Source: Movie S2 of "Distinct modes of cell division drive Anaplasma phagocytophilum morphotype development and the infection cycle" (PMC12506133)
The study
The authors follow the infection cycle of A. phagocytophilum, a bacterium that lives inside a vacuole (the ApV) in its host cell. It has two known forms: a larger, replicating, non-infectious reticulate cell (RC) and a smaller, infectious, non-replicating dense-cored cell (DC). They ask how cell division relates to the change between forms.

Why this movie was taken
It is one of four live recordings made to follow individual ApVs over time, complementing measurements on whole cultures. Host cells are RF/6A rhesus macaque choroidal endothelial cells, infected synchronously with DCs; no drug treatment is stated. Transmitted-light phase imaging, 40X, one grey channel with no fluorescent marker. Single panel, 200 by 200 pixels, with no printed clock, label or scale bar. Images were taken every 5 min, stated as from 16 to 35 h post-infection; the 192 frames would cover about 16 h, so the exact start and end of this file are uncertain.

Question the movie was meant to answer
Does the appearance of an individual vacuole and its contents change during this period, and if so, when and how?

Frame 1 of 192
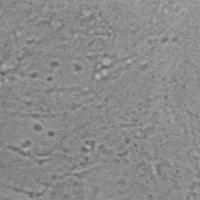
Flat RF/6A endothelial cells are hosting an early to middle stage of *Anaplasma* infection, and no vacuole here can yet be called large or densely packed. In the known cycle, an infectious DC enters the cell inside a membrane compartment and converts to an RC. The RC then divides within that ApV, fed by host nutrients and membrane, and later progeny return to the DC form for release. Synchronous infection means most vacuoles should be at a similar stage, so following one can show whether its growth, the packing of its contents or their movement changes at a definite time.

Without a label, contrast comes only from differences in refractive index and thickness. The cytoplasm is thin, with streaks that are probably cell margins, folds or elongated organelles. Compact dark bodies sit in smoother areas, including a rounded one with a smaller neighbour; these could be nucleoli, which are dense and often grouped within a clear nucleus, or small ApVs. The cluster of phase-bright vesicles higher up could be endosomes, lipid droplets or young vacuoles. Individual bacteria and RC or DC identity cannot be resolved. Growth and internal motion over the coming hours should separate ApVs from host structures.

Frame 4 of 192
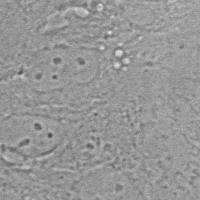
The host nuclei are now recognisable, and the infection shows no clear advance over these 15 minutes. Two smooth, faintly outlined territories each enclose several compact dark bodies that hold nearly the same spacing. This settles most of the earlier ambiguity: the rounded body and its small neighbour are very probably nucleoli, dense sites of ribosome production, rather than ApVs. Sharper focus explains why the outlines appeared so quickly. The upper territory may be two abutting or overlapping nuclei.

Host cytoplasm is active meanwhile. The phase-bright vesicles beside the upper nucleus rearrange and move away from it as a loose group, mainly in the first 10 minutes, while the nucleoli barely shift; smaller granules come and go nearby. Motor-driven transport along microtubules is a likely cause, though cell shape change could contribute. Their lack of visible contents favours lipid droplets or endosomes over ApVs. The granular dark cluster beside the lower nucleus remains unresolved: a small ApV or nucleoli of another nucleus.

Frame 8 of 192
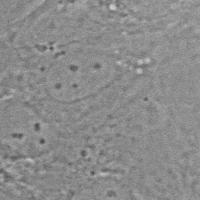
The host cells are repositioning their nuclei, while no vacuole shows a sustained change. The upper nucleus slides toward the phase-bright vesicles by roughly a quarter of its length over 20 minutes. Its four nucleoli keep their pattern, and a single curved margin sweeps beneath them, so this is probably one nucleus rather than the two suggested earlier. The vesicles advance the same way, as expected if this cell's cytoplasm is shifting or the cell is migrating, so independent motor transport is not needed to explain their overall movement.

The lower nucleus instead rotates by about 30 degrees: its three nucleoli turn together and the elongated one swings with them. Because the two nuclei move differently, stage drift cannot explain both. In other cells, dynein on microtubules and actin flow turn nuclei through links in the envelope; either could act here.

The granular cluster beside the lower nucleus changes appearance between frames but does not grow steadily. Dark granules bordering the upper nucleus also come and go; both remain possible small ApVs or host organelles.

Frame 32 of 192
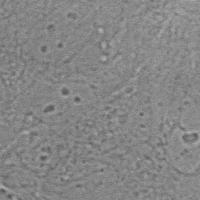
The host monolayer rearranges over these two hours, still with no vacuole that visibly enlarges. The upper nucleus travels steadily away from the lower end of its cell with its four nucleoli in pattern. The phase-bright vesicles stay at its flank, regrouping from a cluster into a loose row. They do not grow, which again favours lipid droplets or endosomes over ApVs.

The lower nucleus migrates too, on a different heading, and holds its orientation until about frame 24 before turning roughly 30 degrees, so its rotation is intermittent.

Above them, a thick-edged cell margin appears at frame 16 and a round, refractile cell by frame 20, which leaves view by frame 32. It may be a neighbour rounding for mitosis or detaching; no division is seen.

The granular cluster I listed as a possible ApV now has an oval outline around it, so it is probably nucleoli of a third nucleus. A newly visible smooth compartment at the right edge holds a large pale-centred body: probably a nucleus and nucleolus, though an ApV is not excluded.

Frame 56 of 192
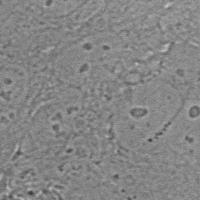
The host cells keep migrating, and still no vacuole can be followed through sustained growth. The upper nucleus and its phase-bright vesicles largely leave view, while the three-nucleolus nucleus continues upward in pattern. The cell at the right instead glides inward past it, so whole cells are moving and this is not stage drift.

That arrival favours a nucleus for the smooth compartment I left open: its pale-centred body keeps its size, and by frame 52 a similar body appears beyond a thin boundary. These are probably large nucleoli in two abutting nuclei, of neighbouring cells or one binucleate cell.

Dark granules clustered near that boundary at frame 44 line up along it by frame 52. They are perhaps lysosomes or other organelles squeezed into the narrow cytoplasm there; small ApVs remain possible. Above the same nucleus, a compact dark body seen from frame 53 looks pale-centred and dark-rimmed by frame 56. A nucleolus of another nucleus would change with focus in this way, so it is only a weak ApV candidate. A granular, refractile cell pushes in at the lower left, then partly withdraws.

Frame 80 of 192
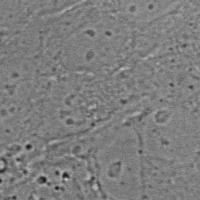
Compact, strongly refractile bodies now populate the lower-left cytoplasm, and they join the list of ApV candidates. An oval, outlined compartment with a dark spot at its edge lies there at frame 64. By frame 72 several darker round bodies are present, some paired with a bright spot, and they remain numerous at frame 80. Densely packed bacteria would raise refractive index this way, but lipid droplets, lysosomes or debris on a stressed cell would too. Because the granular cell keeps pushing in here, the bodies may have been carried in rather than grown in place, and none can be followed securely through enlargement.

In the cell above them, a smooth, rounded, thin-rimmed body lies beside a nucleus with several nucleoli in frames 63 to 69, then is lost among bright vesicles. It could be a nucleolus or a young ApV.

The pale oval I proposed as an ApV fades between frames 57 and 60. A rimmed body of similar size is back in that region from frame 66, so a nucleolus drifting through focus fits better than an expanding ApV. The two abutting nuclei travel downward together, the nearer one turning, which suggests one binucleate cell or closely coupled neighbours. The granules between them scatter until about one remains on the boundary, so they are mobile organelles, probably lysosomes, rather than part of it.

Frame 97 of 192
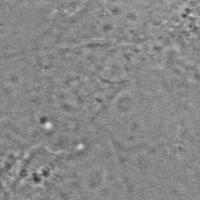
The refractile bodies in the lower-left cell are gathering rather than growing. Scattered at frame 80, they form a compact group by frame 89 and are still clustered now. One body stays apart, can be followed for the full 85 minutes, and barely changes size. That weakens the case for these being expanding ApVs and favours lipid droplets or lysosomes being drawn together, perhaps by dynein, although a slow-growing or non-growing ApV is not excluded.

A different candidate appears in the cell above. Beside the nucleus with several nucleoli, a faint, smooth, thin-rimmed disc can just be made out in frames 91 to 94. It lacks the darkness of the nucleoli next to it, so it may be a young ApV, but it is near the limit of visibility.

Pale, rimmed ovals also come and go at the lower-left cell's edge. One absent at frame 91 lies against the solitary body at frame 94, too quickly for bacterial multiplication to have built it. A fluid-filled vacuole such as a macropinosome, or a membrane bleb, is more likely. Its small, bright form now may reflect defocus, since the nucleoli blur too.

The paired nuclei and their boundary move toward this cell, while the three-nucleolus nucleus travels the other way, so the monolayer is still rearranging.

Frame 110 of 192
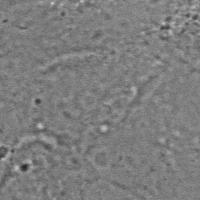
A smooth, round compartment beside the nucleus with several nucleoli now becomes the best ApV candidate. Its thin rim can be followed in every frame from about frame 105 to 110. It encloses an even interior with no grains, paler than the compact nucleoli beside it. RCs packed together, with little refractive difference from the surrounding cytoplasm, could look this even; a fluid vacuole could too. It looks slightly wider than in the blurred frames before 105, but focus could explain that much.

The host cells' edges are active meanwhile. Thick, curved ridges appear, shift and fade at the margins of the central and lower-left cells within 10 to 15 minutes, as expected of actin-driven ruffles, though overlapping folds are possible. Pale vacuoles sit beside these margins, and one looks clearly rimmed at frame 99, which supports the macropinosome reading. The vacuole near the central cell's margin at frames 108 and 110 may be a different one.

The solitary refractile body and its bright partner separate from frame 106 onward, mainly because the dark body moves away from the lower-left cell's edge, so they are two structures, not one compartment. The clustered bodies stay together; only one stands out at frame 110, but overlap or focus could explain that without fusion.

The paired nuclei keep gliding downward, whereas the three-nucleolus nucleus reverses and drifts slightly after them.

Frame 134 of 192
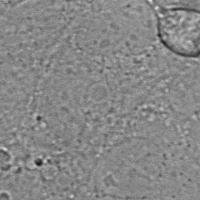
The smooth compartment beside the nucleus with several nucleoli is expanding, the first sustained growth of an ApV candidate here. Over these two hours its rim widens by roughly a quarter in diameter, equivalent to about twice the volume if it is a sphere. Its interior stays even and grainless throughout. Neighbouring nucleoli do not swell with it, so an ApV filled by dividing RCs and supplied with host membrane is the likeliest reading. The bacteria themselves are not resolved.

A second smooth, thin-rimmed compartment lies beside the compact dark body of the lower-left cell from about frame 116. It is smaller and keeps its width to frame 134; a second ApV is possible.

Bodies at the margin of that cell behave differently. One looks single and rounded at frame 118, becomes lobed by frame 122, and shows two or three adjoining parts at frame 126; a similar body enters below by frame 134. Clustering of vacuoles or blebs on a stressed cell would explain this speed better than bacterial multiplication. The solitary body keeps its size while its bright partner closes in again, so their separation was temporary.

Ruffles fade across the central cell as granules spread inward from the upper right, perhaps carried with moving cytoplasm. Behind them, a thick-edged, granular cell pushes in from frame 130 with a thin process attached, probably rounding or retracting.

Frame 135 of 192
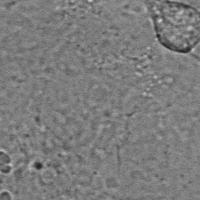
The refractile cell is changing shape quickly while the ApV candidates stay almost the same. Within one 5 min step its lower end tapers and a second thin process appears on the far side. This now looks more like a contracted cell drawn between attachments, or one migrating over its neighbours, than a cell simply rounding up. Actomyosin tension probably shapes its smooth, thick edge, and its granular contents still do not establish infection.

Beneath it, the broad granular field in the flat cytoplasm gives way to fewer, distinct phase-bright vesicles in a loose group. Vesicle transport and cytoplasmic movement could contribute, but the solitary body and the smooth central compartment also fade, so a focus change probably explains part of this. The central compartment keeps its width and its even, grainless interior.

At the lower-left margin, the lobed body resolves into a larger and a smaller rounded part pressed together, with the separate body still below. Neither clearly enlarges, so adjoining vacuoles or blebs remain possible, and growth or fusion is unproven.

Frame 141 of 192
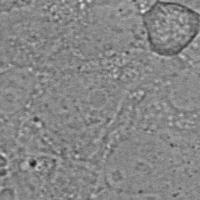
The smooth central vacuole has stopped visibly widening, and the host cells keep shifting and sorting their organelles around it over these 30 minutes. Its rim is complete in sharp views such as frame 141, yet the interior is still even. Well-focused frames show no grains, so their absence is not just blur. The bacteria are probably packed closely enough, or matched closely enough in refractive index, to look uniform.

Beside the compact dark body, the smaller smooth compartment keeps its width. A few dark specks show inside its sharp rim at frames 138 and 139, then it is hard to find at frames 140 and 141 among bright granules. Movement or overlying vesicles explain this better than sudden bacterial packing.

The phase-bright vesicles divide into two groups: a few gather into a short row by frame 140, and more spread through the neighbouring cytoplasm. Such rows often reflect microtubule tracks, but crowding beside a cell margin could also align them. A large, smooth, rounded outline emerges to their right from frame 138; it is probably a nucleus, since an ApV could not reach that size in minutes.

The refractile cell moves inward and broadens from a taper to a blunt polygon, its thin process fading, which suggests tension being redistributed among attachments. No division is seen. The lobed body slips partly out of view.

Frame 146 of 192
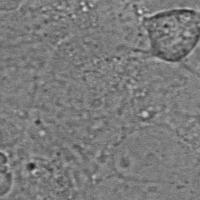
The central vacuole keeps its width, but its interior is perhaps starting to change. Even through frame 145, it shows a few dark specks at frame 146. Beside the compact dark body, a second rounded compartment can be made out again from frame 143, a little farther off than the smooth one seen earlier and also speckled by frame 146. It is probably the same compartment, displaced, although it was not followed through every frame.

The refractile cell looks held between opposing attachments. A thin process reaches sideways from its lower corner from frame 142 as another runs off the far side. Both vary in clarity but are present at frame 146, and the cell creeps a little further in. Actomyosin tension against retraction fibres would fit; no division is seen.

Some phase-bright vesicles gather into a tight cluster by frame 144 and move toward the large nucleus below, leaving one conspicuous bright body beside its margin. The timing favours transport and crowding over bacterial growth; fusion is possible, but overlap or focus could merge them too. That nucleus shifts slightly toward them, its nucleolus moving with it.

At the lower-left margin, the broad lower body moves up against the lobed one without becoming wider, so their contact is movement, not fusion or filling. The solitary body and its bright partner separate again, while the compact dark body stays unchanged.

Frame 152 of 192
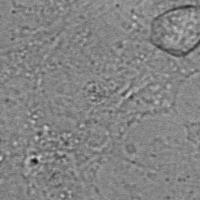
The contents of the central vacuole turn from even to granular within about half an hour. Specks are weak at frames 146 to 148, spread at frame 149, and fill the compartment with separate dark grains by frames 150 to 152. The vacuole itself is no wider than it was while smooth, so this is a change of contents rather than the arrival of a new body. Focus does not explain it well, because equally sharp views half an hour earlier showed an even interior and the surrounding cytoplasm gains no sharpness now. Bacteria could not multiply this fast; they have more probably become individually visible, by shrinking, becoming denser or separating as fluid enters. In the known cycle, RC-to-DC conversion falls between 24 and 32 h [PMC6431796], so condensation is a fair guess that this movie cannot test.

Granules also appear in the rounded compartment beside the compact dark body, amid other crowding granules. The marginal lobed bodies leave view by about frame 150, ending that test of growth.

The conspicuous bright body beside the large nucleus is two adjoining bodies by frame 147 and gives way to a loose vesicle group by frame 150, so overlap or clustering explains it better than fusion. That nucleus keeps advancing upward, a second smooth, probably nuclear outline enters beside it, and ridges form in the cytoplasm between. The refractile cell withdraws slightly.

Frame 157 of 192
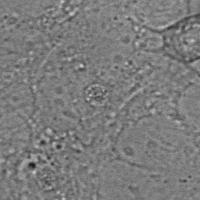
The central ApV is now convincingly a morula of many bacteria. From frame 152 to 155 it gains a continuous rim around separate grains, and it keeps both through frame 157 without widening. Nearby nucleoli remain smooth, faint and smaller. The surrounding cytoplasm is no sharper than half an hour before, so the rim's greater contrast probably comes from the vacuole, perhaps as fluid collects between bacteria and membrane. The grain pattern changes between frames, perhaps as bacteria shift, but RC and DC cannot be told apart.

Beside the compact dark body, the second granular compartment becomes rounded from frame 153. It is a weaker ApV candidate because its rim comes and goes, but its grains became visible at about the same time as those of the central ApV.

The refractile cell extends a thin, broadening process toward neighbouring vesicles from frame 153, and by frame 157 its upper edge is concave, as if it were pulling on a new attachment or respreading. The ridges beside the large nucleus join into one line that lasts 20 minutes, favouring a fold or overlapping margin over ruffles.

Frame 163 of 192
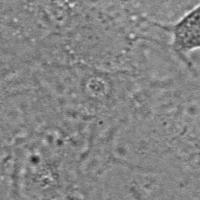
Two host compartments now look like morulae. The central ApV keeps its rim and separate grains through frame 162, and although it looks slightly wider around frames 159 to 162, the difference is too small to call growth. Its grains form a different pattern in almost every frame, as loosely packed bacteria moving in vacuole fluid might, though small focus shifts would also do this. The granular cluster beside the compact dark body, which I rated weaker, gains a steadier rim from frame 158 to 162 and is now a probable second, smaller ApV. Both soften at frame 163 as the whole scene blurs, so their apparent shrinkage and loss of rim there are not evidence of collapse or bacterial release.

The refractile cell retracts over these 30 minutes. Its edges curve inward between thinning processes, one ending at a bright bead, as when actomyosin pulls against retraction fibres; this favours withdrawal over the respreading I suggested. Meanwhile a nucleolus moves in beside the large nucleus, supporting the second nucleus there.

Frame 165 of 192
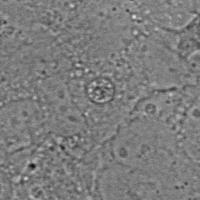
The central ApV is intact: it regains a sharp, nearly circular rim packed with separate grains within 10 minutes, so its faint, small look at frame 163 was defocus, not bacterial release. It appears wider at frame 165 than at frame 164, but because focus is still recovering this is not secure growth. The grains lie in a new pattern at each step, which fits bacteria shifting within the vacuole or a changing focal plane.

The smooth nucleus beside the ApV shows three nucleoli again, and a cell margin now separates both from the cell with the large nucleus. The ApV therefore probably sits near the nucleus of the left-hand host cell, as is common for these vacuoles. Phase-bright vesicles cluster against its upper side, but fusion with it is not seen.

The smaller candidate moves downward with the compact dark body and keeps a rounded outline. Another small, rimmed body across the margin could be a nucleolus or a young ApV. The refractile cell rapidly loses its thick edge and mostly withdraws, leaving bright beads behind, perhaps at former attachments.

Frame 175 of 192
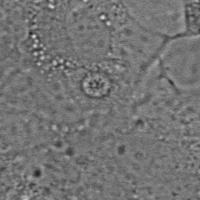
The central ApV persists as a discrete morula and widens only slightly over these 50 minutes. Its outer rim is a few percent wider at frames 174 and 175 than at frame 165, too little to judge alone, and its grain pattern keeps changing. Its outline turns ragged and flattened around frame 173, then is round and rimmed again two frames later. Brief squeezing by surrounding cytoplasm or a focus shift, since the whole scene softens then, would explain this; rupture would not restore the compartment so quickly.

The phase-bright vesicles move off the ApV's upper side and string out along a smooth nuclear territory above it, so they were probably passing organelles rather than membrane fusing with it. The ApV now lies between that nucleus and the left-hand one it has accompanied for hours. Its closeness to the upper nucleus leaves its host cell a little less certain.

The smaller candidate slides out of view at the lower edge by about frame 167, still granular when last seen, so its fate is unknown; the bright vesicles left near the compact dark body are other organelles. The refractile cell had not withdrawn fully: branching processes sharpen from frame 170, and its granular body reappears, consistent with tension between attachments.

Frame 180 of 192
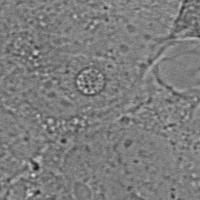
The central ApV keeps a tight, circular boundary while its contents rearrange, its width holding within this half hour. At frame 175 dark grains gather near its centre; from frame 176 they spread to the rim, form coarser clumps with clear patches around frames 178 and 179, then look like separate, evenly spaced grains at frame 180. The pattern is partly kept from one frame to the next up to frame 178 and lost by frame 181, as if loosely packed bacteria were shifting in vacuole fluid; a changing focal plane would do this too. Five minutes is too short for multiplication, and the grains cannot be assigned to RC or DC.

The vesicle row above the ApV breaks into looser groups, leaving the vacuole clear of it, which further weakens fusion. Other vesicles line the lower edge of the smooth nucleus beside the ApV from frame 176 onward, probably organelles crowded against the nuclear envelope. The vacuole shifts slightly toward that nucleus, perhaps carried with the cytoplasm.

The refractile cell's body advances again as its broken lower process becomes a continuous arc around a smooth area, possibly a gap in the monolayer or a thin cell sheet.

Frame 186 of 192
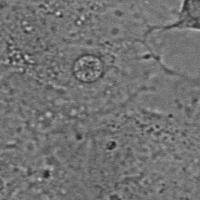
The central ApV shows no break in its rim while its contents loosen into coarser, irregular clumps. The evenly spaced grains of frame 180 give way to a dark central knot in frames 181 and 182. By frame 185 the clumps leave a clear crescent inside the rim, partly filled again at frame 186. The crescent suggests the vacuole still holds fluid space in which bacteria can move, although changing focus, obvious at frame 184, could also reshape the pattern. Its width stays within its usual variation.

The ApV travels upward, mostly with the nucleoli above it. The left-hand nucleus shares roughly half of that shift and the vesicles lining it somewhat less. The vacuole is therefore being carried with the upper nucleus's surroundings, but it sat beside the left-hand nucleus for hours, so this does not settle which cell holds it.

A small dark, rimmed body across the margin, clear from frame 181, drifts downward without enlarging; a small ApV, lysosome or nucleolus is possible.

The refractile cell withdraws, leaving a thin, branching arc with a bead that shifts outward, as in retraction fibres under tension. The smooth area behind it stays empty of organelles, favouring a monolayer gap.

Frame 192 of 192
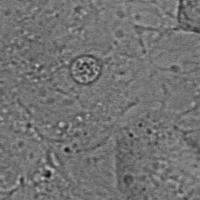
The central ApV ends the movie rimmed and full of separate, restless grains, with no rupture or bacterial release. Its contents form coarse dark bars at frame 187, a clump against one side at frame 190, and evenly scattered grains with a clear rim zone by frame 192. This again fits bacteria moving in fluid, with small focus shifts an alternative. Each step is too small to see as growth, but the rim is now about 15% wider than when the grains first became distinct around frames 153 to 157. The vacuole has therefore kept expanding slowly for three hours after turning granular, by further division, fluid entry or both. Nothing here shows conversion to DC.

The refractile cell's retraction arc breaks up from about frame 189, leaving a short fork and an isolated dark remnant, probably a fibre that lost its attachment.

Below the ApV, a curved margin sharpens under the phase-bright vesicles, whose largest member keeps its size. The neighbouring cell's straight edge also sharpens as its small rimmed body moves away and pales; it initially shifts alongside a nucleolus, which fits one of the identities I allowed.

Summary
*Anaplasma* multiplies inside a membrane-bound ApV, which needs host membrane and nutrients to expand while its host cell stays alive. Frame times count from the movie's start; its infection age is uncertain. For roughly the first 7.5 h the endothelial monolayer rearranged and no vacuole could be securely followed. Many early candidates were probably lipid droplets, lysosomes or nucleoli.

One ApV then passes through three phases. It is a smooth, even, thin-rimmed disc beside a host nucleus, faint from about 7.5 h (frame 91) and followed in nearly every frame from 8.7 h (frame 105). While smooth it expands by about a third in diameter, reaching a plateau at about 11.2 h (frame 135). Between 12.1 and 12.6 h (frames 146-152) its interior turns granular at unchanged width. From about 13.7 h (frame 165) it widens slowly again, ending at 15.9 h as a large morula, with no release seen. A second, smaller compartment also goes from smooth to granular at about 12-12.6 h, with a short break in tracking, then leaves view near 13.8 h. A refractile neighbour contracted between attachments.

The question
Yes, for appearance. An individual vacuole changes from smooth to granular in about 30 min near 12-12.6 h. That is about 28-28.6 h post-infection if recording began at 16 h, or up to 3 h later if it ended at 35 h. Interior texture rises more than threefold while overall image sharpness does not change, so focus alone is unlikely. Diameter rises by about a third before the change, stays flat through it, then gains about 15-18%. From frames 105-116 to the end the total is roughly 1.6-fold. The rim is faint early, so these sizes are approximate. In another recording from this study, two abutting smooth vacuoles turn granular about an hour apart, beside one already granular, so vacuoles need not switch together. Without markers, the movie cannot show RC-to-DC conversion or when division stops, although population studies place conversion at 24-32 h [PMC6431796].

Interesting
First, the ApV's contents become granular within about half an hour at constant width, too fast for multiplication. Bacteria may shrink, become denser or separate as fluid enters, perhaps during conversion to DCs. Confidence is high that the contents changed, low to moderate for conversion. Z-stacks with fluorescent bacteria, a vacuole-membrane marker and APH1235, which is strongly induced at 28-32 h [PMC9765717], would test this.

Second, growth and granulation are separated: the smooth ApV expands, pauses from about 11 to 13.5 h, then widens slowly while granular. RC division may drive the first expansion, and fluid entry or remaining division the last. Confidence is moderate for the size curve, low for the causes. Counting bacteria per ApV, or blocking division before and after granulation, would separate them.

Third, the grains form new patterns: consecutive frames are on average no more alike than frames 40-60 min apart, and sometimes a clear crescent opens. Bacteria may drift freely in fluid rather than being anchored to the membrane. Confidence is moderate, since small focus shifts could contribute. Second-scale imaging at locked focus, with tracking of labelled bacteria before and after granulation, would distinguish them.

